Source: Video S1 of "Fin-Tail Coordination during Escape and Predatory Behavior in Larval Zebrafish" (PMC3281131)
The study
The authors film freely swimming zebrafish larvae (Tupfel long fin strain, 7 or 14 days post fertilization) at high speed during startle and prey capture, and measure how the tail and pectoral fins move together.

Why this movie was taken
It is one of three example movies of predatory strikes. Two or three larvae were put in a 55 mm dish with about 100 paramecia; the operator triggered the camera on seeing a strike, saving the previous five seconds. Single grey-scale view through a dissecting microscope, lit from below; no fluorescent marker. Recorded at 506 frames per second; the movie plays at 1/10 real speed. It is not stated whether every recorded frame is kept. No clock or scale bar; average larval length is 4.65 mm at 7 days and 6.93 mm at 14 days, and the age of this larva is not stated. The target paramecium is not labelled, and the green strip at the right edge is not explained.

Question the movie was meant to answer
How do the body, tail and pectoral fins move before, during and after a strike at prey?

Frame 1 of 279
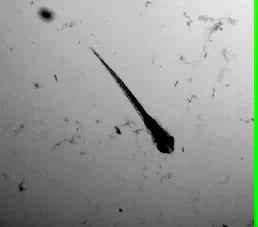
A zebrafish larva hunts by sight: in other work, the retina passes small moving targets to the tectum and pretectum, which recruit hindbrain and midbrain neurons projecting to the spinal cord. Spinal circuits then contract the axial muscle of the two sides to bend the trunk and tail, while separate motor neurons move the paired pectoral fins just behind the head. Larvae typically converge their eyes, make small orienting bends to center the prey, then lunge and engulf it. This recording asks how tail thrust and fin movements are combined across such a strike, since the fins could steady, steer or brake the body.

At this moment the larva is between tail bends: its axis is almost straight from head to tail tip, with no bend that would produce thrust or a turn. The pectoral fins appear to lie back along the trunk, where only faint margins show, though transparent fins are hard to resolve in transmitted light. A small rod-shaped body, probably a paramecium, lies less than a tenth of a body length from the snout and to one side, so the larva would have to turn to reach it. Similar rods lie elsewhere, so this target is a guess. The larva could be gliding or resting; one frame cannot tell, and eye convergence is not resolved.

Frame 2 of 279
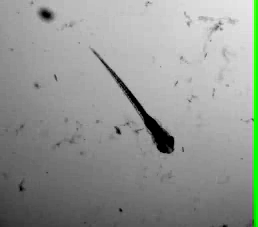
The larva holds its posture over this step: the trunk and tail stay straight, the head keeps its position and heading, and the faint margins along the trunk, possibly the folded pectoral fins, do not visibly shift. The axial muscle is therefore not producing a visible bend, and the larva is not in the middle of a vigorous tail sweep. If every recorded frame was kept, only about 2 ms have passed, too short to separate rest from a slow glide.

The probable paramecium beside the snout also stays in place. That does not argue against it being live prey, because paramecia typically swim about a millimetre per second and would cover only a few micrometres in this time. The larva may already be tracking it visually, but nothing in its movement shows that yet.

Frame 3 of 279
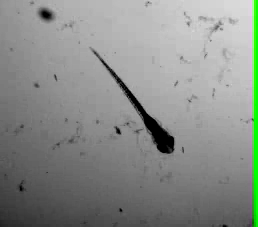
The larva is still holding its straight posture, with head, trunk and tail tip where they were, and this now argues more firmly against ongoing swimming. In other work, larvae beat their tails at a few tens of cycles per second, and a beating tail moves fastest as it passes through the straight position. Even the roughly 4 ms covered so far, if every frame was kept, should then have displaced the tip visibly. The axial muscles of the two sides are probably quiet or balanced, as in the pause between swim bouts, though a very slow glide remains possible.

A thin margin beside the trunk just behind the head looks slightly sharper, consistent with a folded pectoral fin, but it has not swung outward, and the difference is within compression flicker. The probable paramecium also keeps its place beside the snout, and the larva has not begun a visible turn toward it.

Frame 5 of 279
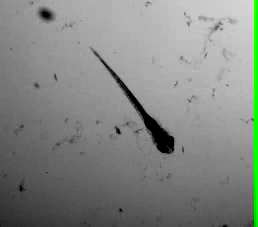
The larva remains in its pause, with trunk and tail straight and the head on the same heading, so neither a turn nor a lunge has begun. If every frame was kept, about 8 ms have now passed since the start. A glide of one body length per second would have carried the snout nearly 1% of a body length, about the smallest shift that could be seen here, and none is evident. Any remaining glide is therefore slow, and water drag has probably already stopped most of the motion from any earlier tail beat.

The faint margins beside the trunk stay close to the body, so the pectoral fins, if that is what they are, show no outward stroke. The probable paramecium also holds its place beside the snout. The larva could be watching it or simply resting, and its posture does not yet tell these apart.

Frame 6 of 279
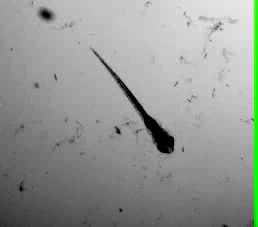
The larva is still paused: its axial muscle produces no visible bend, and the head, trunk and tail tip keep their positions and heading. About 10 ms have passed since the start if every frame was kept. This stillness does not mean that the visual system is idle. In other work, even direct optical stimulation of the larval brain evoked prey-capture-like J-turns only after roughly 190 ms (PMC3640207), so the retina and tectum could be processing the nearby target without any motor output yet. Nothing here shows that they are.

The margin beside the trunk looks less distinct than before, but the whole field brightens at this step as the lamp flickers, so this is not evidence that a pectoral fin moved. The probable paramecium has not clearly moved relative to the snout.

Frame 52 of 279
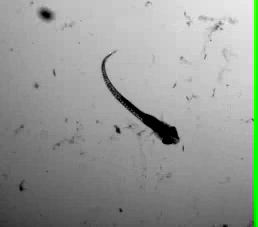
The larva has left its pause and is making an orienting turn that its pectoral fins began. It stayed still until about 63 ms. Both fins then unfolded and swept forward together in about 14 ms, a few milliseconds before any tail bend was visible, and the head slid back by about 2% of a body length. This fits fin muscles pushing water forward and the body back, though the link rests on timing. Only then did the head swing about 18 degrees, nearly all of it within 22 ms, carrying the probable paramecium from about 24 degrees off the head's axis to just past it on the other side. This favours hunting over resting, although the rod is still uneaten.

The tail is bent toward the side to which the head turned, so axial muscle on that side is probably contracting while commissural inhibition, known from other work, quiets the opposite side. The bend began in the trunk and travels tailward: the trunk is straightening while the tail tip has curled to nearly a right angle with the head. Far-caudal, one-sided bends of this size are typical of the J-turns larvae use to align with prey (PMC3675323), which in other work often come with in-phase fin strokes (PMC3640207).

The fins have since swung back and now stand out only faintly. A more distant rod has moved at about paramecium speed, whereas the target has shifted only about 1% of a body length.

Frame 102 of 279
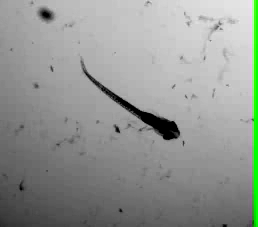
The larva completes its J-turn with a second paired fin stroke and then lets most of the tail bend relax without lunging. Just after 100 ms both pectoral fins swept forward together from beside the trunk to alongside the head in about 16 ms, then folded back over the next 40 ms or so. The tail tip reached its tightest curl during this sweep, pointing more than a right angle away from the head's axis, and has since uncurled to a shallow hook on the same side. It barely moves over the last 10 ms. The caudal muscle's one-sided contraction is probably fading, though slow passive recoil would look the same.

The head turned a further 6 degrees and shifted sideways and slightly backward, by 4–5% of a body length in all. The backward part fits a back-paddling stroke of the fins; in other work J-turns often combine in-phase fin strokes with slow backward movement (PMC3640207). The target moved about as far, so the gap is unchanged and the target lies about 7 degrees past the head's axis. It could be swimming or carried by water the larva displaced, so it is not yet certainly live. About 100 ms have passed since the last note.

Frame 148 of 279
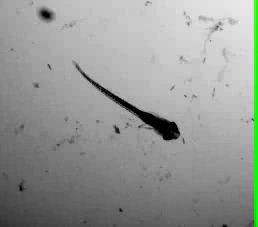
The larva is still aiming rather than striking: its tail is unwinding from the J-like bend while the head keeps its place and heading to within about a degree. The angle of the caudal hook has roughly halved, but a weak bend to the same side remains and is steady over the last 10 ms. One-sided motor drive to the caudal muscle is probably fading, with elastic recoil helping to straighten the tail; movement alone cannot separate these. About 90 ms have passed if every frame was kept, with no net advance.

The target has shifted about 2% of a body length toward the front of the snout and tilted while the head stayed put, cutting the gap from about 6–7% to 5% of a body length. Other rods moved in different directions, which strengthens the case for live prey swimming on its own. Both pectoral fins stay folded back close to the trunk throughout, with no stroke, so the larva is holding station without paddling. A forked streak behind the head is one folded fin lying beside a loose fragment that was there before the turn.

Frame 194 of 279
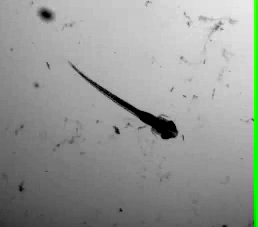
The larva now appears to be using its pectoral fins as brakes or back-paddles. They stayed folded until about 365 ms, then opened on both sides and swept forward together in under 20 ms; they now lie alongside the head. As they sweep, the head and snout shift tailward by about 1.5% of a body length. Fin muscles are probably driving this near-symmetrical stroke, pushing water ahead and the body back, although the link is inferred from timing.

This retreat reopens a closing gap. While the head held still, the target swam across the front of the snout, from slightly one side of the head's axis to slightly the other, and came within about 3.5% of a body length; the back-stroke has restored about 5%. The larva may be setting its striking distance, which is a guess.

The old caudal hook has almost gone. In the last few milliseconds the middle of the tail has begun to bend again toward the same side and the head has just started to turn that way, so a new burst of axial muscle activity is probably starting.

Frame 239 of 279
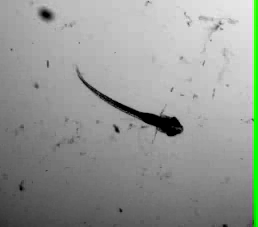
The larva has struck and taken its prey, and is now stopping. From about 375 ms bends ran down the tail toward the same side as before, twice, about 38 ms apart (roughly 26 beats per second), with the tail returning to about straight and its tip briefly crossing over between them. Approach swims in other work beat at 20–35 Hz (PMC3650304). Axial muscle on the turning side was therefore probably recruited twice, with the opposite side or recoil straightening the tail between. The head turned about 10 degrees toward the bends.

The pectoral fins made another, shallower forward sweep during the first bend, then swung back and lay flat against the trunk as the second bend travelled down the tail. With the fins tucked, the head advanced about 3% of a body length in some 25 ms. At about 450 ms the front of the snout bulged as a pale, gaping rim and touched the paramecium. The prey then pivoted and went in at the mouth, gone by 457 ms, moving toward the larva while the larva moved toward it. Suction plus forward movement is the likely mechanism, though the mouth is seen only from above.

As the prey vanished, both fins swept forward until almost perpendicular to the trunk. The head stopped advancing, which supports braking. The snout tip drew back by about 1%, which may be the mouth closing.

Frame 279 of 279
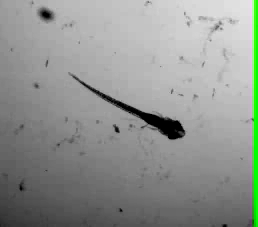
The larva has finished its braking and returned to a quiet posture, very probably with its prey inside. Over about 80 ms, if every frame was kept, both pectoral fins have folded from nearly perpendicular back along the trunk, where thin streaks now mark them. The fold took about 40 ms, roughly twice as long as the forward sweep. Fin adductor muscles probably drew them in. The tail has unwound to a shallow curve, consistent with fading one-sided axial drive plus elastic recoil. The head has rotated back by roughly 5–6 degrees, as expected when an unwinding tail pushes against the water.

The body has also crept forward by about 2% of a body length, the opposite of the slips seen when the fins swept forward. The rearward fin fold may supply some of this thrust, although the unwinding tail could too. Over the final 10 ms, nothing moves measurably, so tail and fins have become quiet together.

No paramecium has reappeared at the snout, so there is no sign that the prey was spat out, though swallowing cannot be seen. Across the movie, one-sided tail bends turned and aimed the body, while the paired fins always moved together, sweeping forward around turns and stops and lying flat during the lunge.

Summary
A hunting larva uses vision to choose a target, one-sided axial muscle contraction to aim, and paired fins to control body position; the neural steps are known from other work. Times assume 506 frames per second with every frame kept, which a steady 100 Hz lamp flicker through the movie supports. The larva stayed still for about 63 ms beside a paramecium. Both pectoral fins then swept forward, the body slid slightly back, and a few milliseconds later a one-sided bend ran down the tail into a J-like curl. The head turned about 18 degrees within 22 ms and a further 6 degrees by about 165 ms, with a second paired fin sweep at about 105–120 ms. Until about 365 ms the fins stayed folded, the head held steady, the tail slowly unwound, and the prey swam across the front of the snout. A third fin sweep (366–383 ms) backed the larva away again. Two tail bends at about 26 Hz, with a shallower fourth fin sweep during the first, led into a short lunge with the fins tucked. The mouth met the prey at about 450 ms and it was inside by about 457 ms. The fins at once swept forward to almost perpendicular and the advance stopped. Fins and tail then relaxed, and the larva was quiet by the end (549 ms).

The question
The movie answers it well for this one strike. Before the strike, both fins sweep forward together with each turn or retreat (frames 33–40, 54–62 and 186–195), and the tail bends to one side. During it, the tail beats with a bias to that side, the fins fold flat, and the head advances about 3% of a body length (frames 218–230). The prey pivots and enters the mouth in frames 229–232. Afterwards the fins sweep forward (frames 232–241), then fold over about 40 ms as the tail straightens. Muscle activity is inferred from movement, braking from timing, and mouth opening from a view from above.

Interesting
1. The fins led the tail: they began to sweep forward about 4–6 ms before the first tail bend was visible. Fin motor neurons may be recruited ahead of axial ones, or small early axial activity may be unseen. Confident of the order here, unsure it is general. Record fin and axial motor nerves together during evoked J-turns.

2. Each of the first three forward fin sweeps accompanied a backward slip of about 1.5–2% of a body length. The third came when the prey was only about 3.5% of a body length from the snout and restored roughly 5–6%. The larva may back-paddle to keep prey at striking distance; in other work J-turns often include in-phase fin strokes and backward movement (PMC3640207). Sure of the movement, unsure of its purpose. Compare gap and heading in larvae with and without pectoral fins.

3. The strike was gentle, averaging little more than one body length per second, and the prey moved toward the mouth as the larva moved toward it. Suction and forward movement therefore probably shared the capture, and tucking the fins may have cut drag. Moderate confidence. Side-view high-speed filming with flow tracers would separate the two.

